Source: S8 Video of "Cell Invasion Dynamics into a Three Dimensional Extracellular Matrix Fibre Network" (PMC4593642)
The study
The authors build a computer model of how a cell and its filopodia (thin finger-like protrusions) enter a three-dimensional network of matrix fibres, and compare it with live imaging of human umbilical vein endothelial cells (HUVECs) in collagen gels inside microfluidic devices.

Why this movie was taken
It is one of three experimental movies of cells in gels polymerised at different pH (9, 7 and 5), which changes pore size, fibre diameter and stiffness. This one is the pH 9 gel, matched in the model to the smallest pores (0.5 µm). HUVECs express cytosolic GFP (green). Collagen I fibres (white/grey) are seen by confocal reflectance, without a label. The medium contained VEGF and S1P. It is a single 3D confocal view at 60x; the small inset at top right is a software navigator. Frames are about 5 min apart; the caption gives 30 min in total, while the printed clock in the last usable frame reads about 24 min. Scale bar 30 µm.

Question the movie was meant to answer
How do the cell and its protrusions behave over time in this gel, and what, if anything, happens to the surrounding collagen fibres?

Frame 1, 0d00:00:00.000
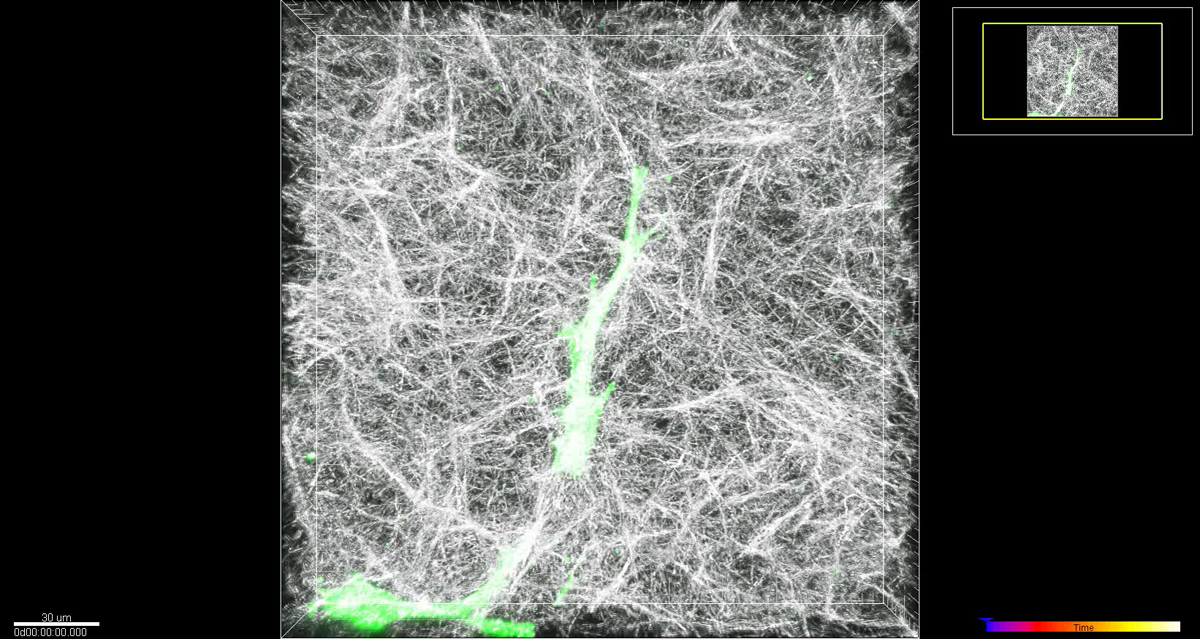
Two endothelial cells sit in a dense collagen I mesh, and the movie asks how they probe it and whether they deform it. The pores, modelled at about 0.5 µm, could admit thin actin-filled filopodia but not a cell body or nucleus, so advancing would require pushing fibres aside, pulling on them or digesting them. In other work, VEGF and S1P drive endothelial protrusion and migration through Rho-family GTPases, integrins grip collagen, actomyosin pulls on it, and membrane proteases such as MT1-MMP open paths.

At the start, the central HUVEC is already polarised into a spindle roughly 110 µm long, with a broad body at one end, a slender process at the other and a few short side protrusions, some branching near the thin end. Cytosolic GFP shows the cell's volume but may miss the finest filopodia. A second cell, at the lower edge, sends an arm toward the broad end. In the roughly 30 µm gap between them, collagen is gathered into a bright strand aligned with both cells, and fibres also converge near the slender tip. This probably records earlier traction, although the cells may instead have followed pre-existing bundles. One frame cannot show which end leads or whether force is acting now.

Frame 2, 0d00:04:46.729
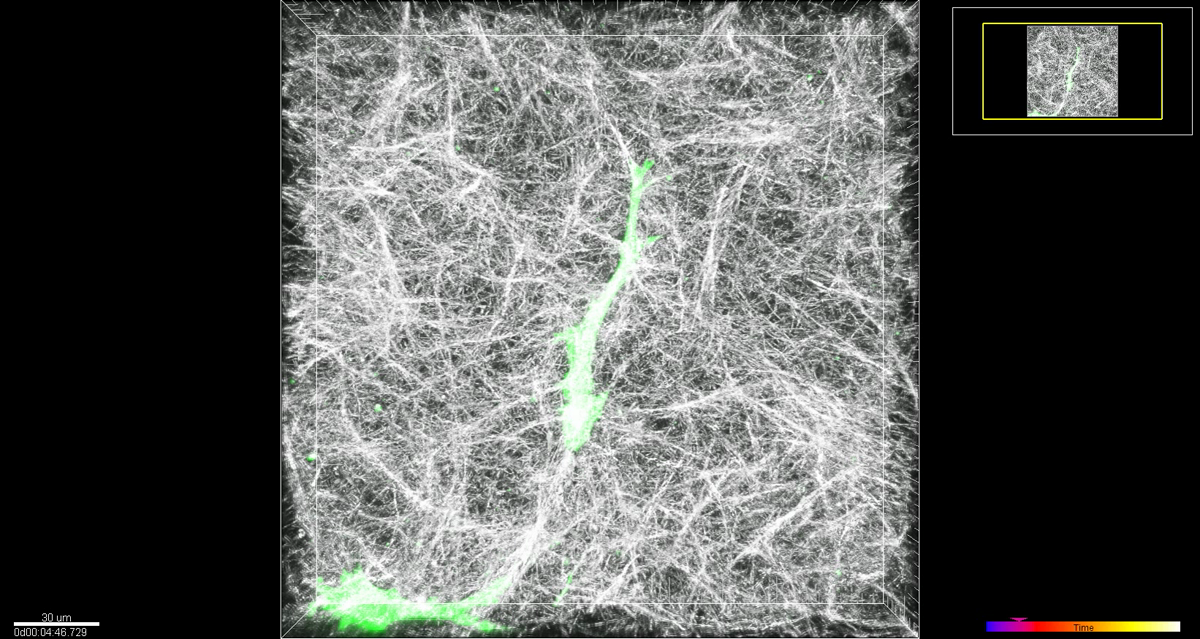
Both endothelial cells are withdrawing from the gap between them, which widens from about 30 to 50 µm in under five minutes. The central HUVEC's broad end pulls back about 9 µm and narrows to a blunt point, while its slender tip stays nearly in place and forks. The whole cell therefore shortens rather than moving forward, making the broad end the probable rear. Several side protrusions shrink or vanish. The second cell's arm retracts by roughly 14 µm, and a lower branch beside it thins.

Roughly 2 µm/min suggests actomyosin contraction combined with adhesion release at the withdrawing ends, probably through RhoA/ROCK, though neither is labelled here.

The collagen strand persists and now spans the larger gap, still reaching both cells, so aligned matrix outlasts the protrusions. Fibres just behind the central cell's rear move a few tenths of a micrometre, at most about 0.8 µm, away from the departing cell, while a curved bundle joining the strand and more distant fibres barely move. A shift opposite to the rear's own withdrawal fits elastic relaxation as adhesions let go, so the rear had probably been pulling on this matrix.

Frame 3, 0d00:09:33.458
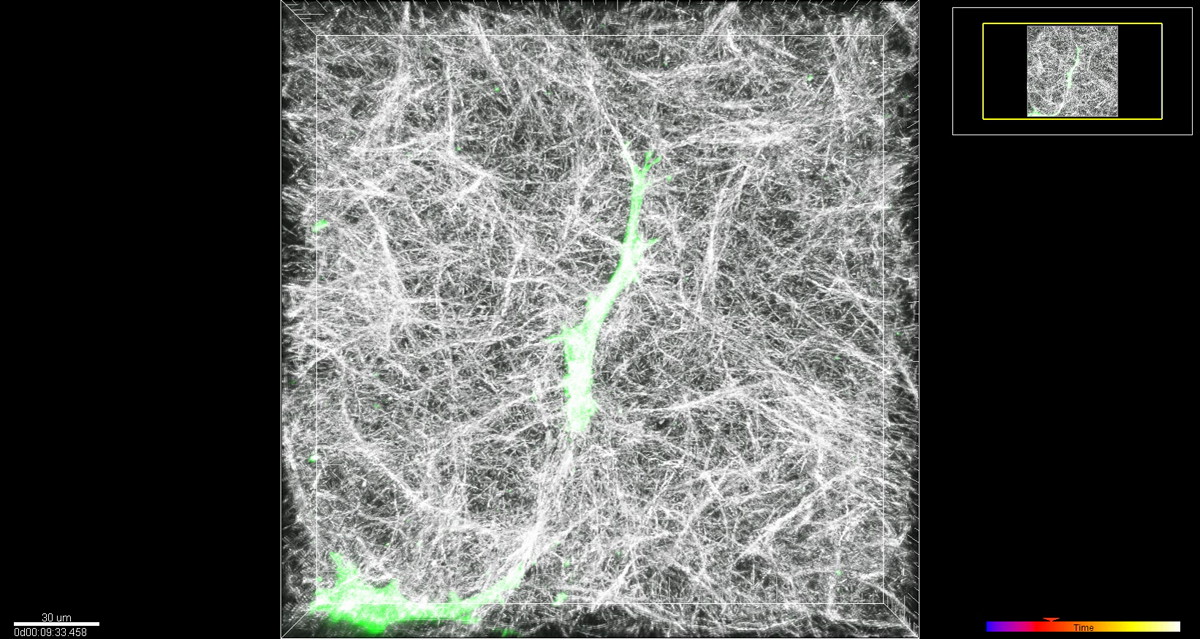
The central HUVEC keeps withdrawing its rear, but more slowly (about 6 µm, or 1.3 µm/min), and its slender end now roughly keeps pace. One prong of the blunt fork sends a fine spike about 6 µm along the collagen bundle that converges there, while the other prong splits into two thin spikes, so the cell's overall length hardly changes. Contractility with adhesion release at the rear probably continues, while Rac/Cdc42-driven actin assembly may be renewing the tips. The lower side lobes flatten, and one side protrusion near the shoulder lengthens slightly.

The second cell reverses its retraction: its arm re-extends about 6 µm along the collagen strand while a lower branch disappears, and its body grows a new pointed protrusion elsewhere. The aligned fibres probably guide the arm by contact. A separate GFP fleck about 7 µm long also appears near the edge of the imaged volume.

Collagen along one flank of the central cell's body shifts about 0.4 µm, locally 0.8 µm, toward the slender end, the same way the rear is moving. The cell is probably dragging fibres still attached to its sides as it contracts. The strand and the curved bundle joining it stay within about 0.3 µm and keep their alignment, with the strand's dense end left behind where the rear had been. No cleared track is evident, so proteolysis remains undemonstrated.

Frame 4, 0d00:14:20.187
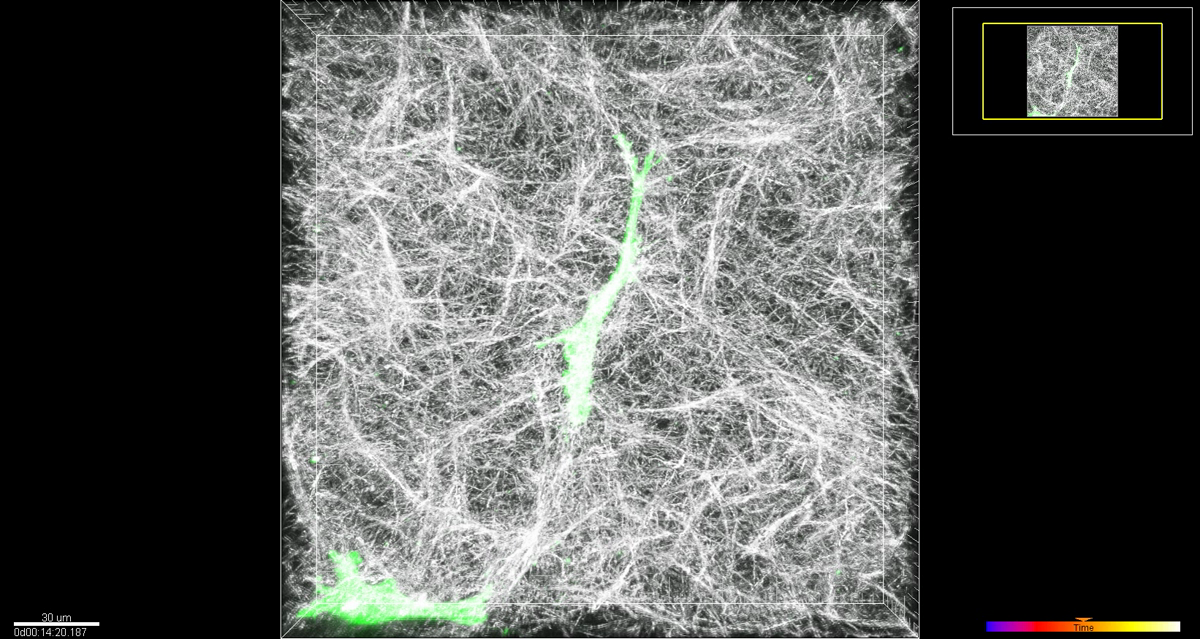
The central HUVEC is now advancing at its slender end as its rear retraction slows to about 3 µm, or 0.6 µm/min. One fine spike has become a thicker, GFP-filled branch reaching several micrometres farther along the collagen bundle that already converged there, while its sister branch stays about the same length. This suggests exploratory branching, with Rac/Cdc42-driven actin assembly probably strengthening the branch that gains better footing. The shoulder protrusion also lengthens by about 3 µm, while a small spike on the shaft disappears. GFP specks lie about 5 µm behind the rear, probably remnants or retraction fibres still held by the matrix.

The second cell's arm withdraws about 13 µm along the strand, more than undoing its previous extension, so contact guidance gave it a track but no lasting commitment. Its upward protrusion broadens and forks, pointing to redirected probing.

The matrix now moves most beside the central cell's body: fibres on one flank shift about 0.6 µm, locally just over 1 µm, toward the slender end, while those behind the rear and along the strand slip about 0.3 µm the other way. Fibres carried with the body and fibres relaxing behind it fit a cell that pulls on its flanks while letting go at its rear. The strand stays aligned where the second cell's arm had been and does not collapse, so its alignment probably no longer depends on that arm's pull; entangled or plastically rearranged fibres could hold it.

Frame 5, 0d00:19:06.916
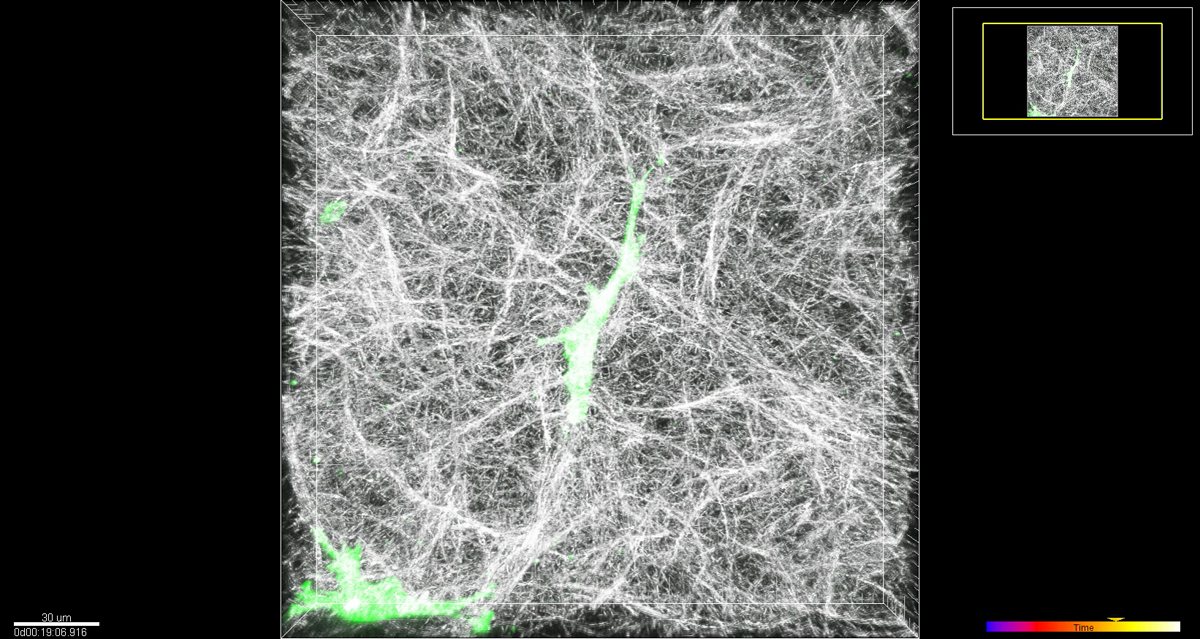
The central HUVEC abandons the branch that seemed to be winning. That branch, about 15 µm long, retracts to the fork, leaving at most a short stub, while its sister thins to a thread with a GFP-bright bead at its tip. The front therefore loses ground while the rear barely moves, so the earlier advance was transient probing, not committed migration. Adhesions there probably failed to mature, allowing actin disassembly and contraction to withdraw the branch. Short new protrusions along the shaft suggest that activity shifts sideways; the shoulder protrusion persists.

The collagen bundle the branch followed remains straight and nearly in place, with no obvious recoil or cleared track. The branch probably used existing fibres without pulling strongly on them. Beside the cell's body, by contrast, fibres still creep about 0.3 µm toward the slender end, so what pulling remains is probably along the flanks.

The second cell's arm narrows without shortening, while a fine spike extends from its upper protrusion and its opposite side spreads. A GFP island now sits apart below the arm, either pinched off or joined to the cell outside the imaged volume. Far from both cells, a GFP patch about 13 µm long fills the site near the volume's edge where a smaller fleck showed at 9:33 and only a faint spot at 14:20. Its return at one place suggests another cell's protrusion entering the volume repeatedly, rather than a loose fragment.

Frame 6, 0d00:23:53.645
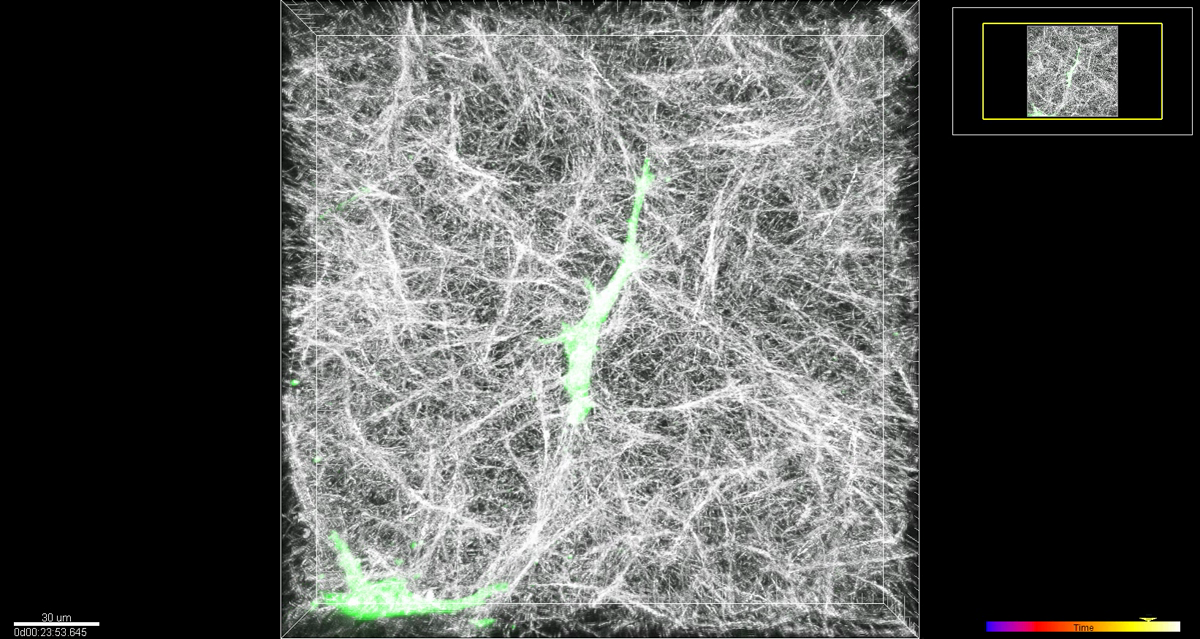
The central HUVEC simplifies its front into one leading process. The fork and beaded thread are gone, and a single GFP-filled extension reaches about 8 µm beyond the former fork, though no farther than the bead had, while the rear stays in place. The cell has probably either thickened the surviving thread or replaced it; in both cases the slender end remains the active front, so polarity was not lost when the branch retracted. The shoulder protrusion holds, and a neighbouring side spike lengthens by about 2 µm.

The second cell also simplifies: its forked upper protrusion becomes one process and its opposite side retracts roughly 8 µm, while its slender arm re-extends about 5 µm, curving into the collagen strand. This repeated return favours contact guidance. Fibres next to its body shift by up to about 1 µm toward the arm, away from the retracting side, so this cell is probably redistributing its pull as it changes shape.

The strand still links the cells, and it and its neighbouring bundles move by no more than about half a micrometre. Pulling there is therefore weak or balanced now, with no sign of cleared tracks. Over 24 minutes, the protrusions turn over faster than the matrix remodels, without sustained invasion.

The distant GFP patch has become a thin thread about 24 µm long that reaches farther into the volume, supporting another cell's protrusion over a fragment.

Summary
Endothelial cells in dense collagen probe with protrusions, probably built by actin assembly and stabilised by adhesion, while contraction withdraws poorly anchored ends. At 0 min, the central HUVEC is a spindle about 110 µm long, and an aligned collagen strand bridges the gap to a second cell. By 4:47 both cells have withdrawn from the gap. The central cell's rear retracts about 18 µm by 14:20, then nearly stops. Its slender front forks, and one branch extends along a collagen bundle by 14:20 but is gone by 19:07. At 23:54 a single process remains, with its tip only about 3 µm beyond the start, so the cell has shortened by roughly 15 µm rather than invaded. The second cell's arm repeatedly retracts and re-extends along the strand while its upper protrusions form, fork and simplify. The strand persists throughout; fibres near the cells shift by tenths of a micrometre to just over 1 µm between frames. Contractility, adhesion and proteolysis are inferred, since only cytosolic GFP and collagen are visible.

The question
This movie answers the question partly. Protrusion behaviour is clear: branches turn over within about five minutes (14:20 to 19:07), the rear retracts mainly from 0 to 14:20, and neither cell sustains an advance. The collagen response is small but organised. While the rear retracts, fibres behind it move away from the cell by about 0.8 µm in all, and fibres beside the body move toward the front, up to just over 1 µm by 14:20. This fits relaxation where the cell lets go and drag where it still holds. The strand neither collapses nor loses its alignment, the bundle under the lost branch does not recoil, and no cleared track appears. The movie cannot show how the alignment arose, measure force, or attribute limited invasion to pore size. In the companion pH 7 and pH 5 movies, fibres near the cells shift by similarly small amounts between frames, but one field per gel cannot establish whether pore size matters. The projected view and cytosolic label may also hide depth movements and fine filopodia.

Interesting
1. The intercellular collagen strand outlasts withdrawal of both cells, suggesting plastic remodelling or pre-existing alignment. I am confident that it persists, but not why. In other work, cell forces remodelled collagen (cancer cells) and fibrin (endothelial cells) in a way only partly reversed by removing the cells (PMC6472805). Imaging from seeding, then releasing tension with cytochalasin D or cell lysis, would separate lasting realignment from elastic strain here.

2. The branch that followed the collagen bundle was lost without visible fibre recoil, and the final process ends near its sister's former position. Fibre contact may therefore guide a branch without stabilising it. Confidence is moderate, because five-minute sampling could miss regrowth or swinging. Faster imaging of Lifeact with paxillin, across many forks, would test whether adhesion maturation predicts survival.

3. The central cell's rear retracted well before its front advanced stably, and the second cell withdrew from the same gap at first. This could be uncoupled contraction or mutual repulsion after contact. Confidence is low with one pair. Isolated cells compared with pairs, with a RhoA biosensor and ROCK inhibition, would distinguish them.

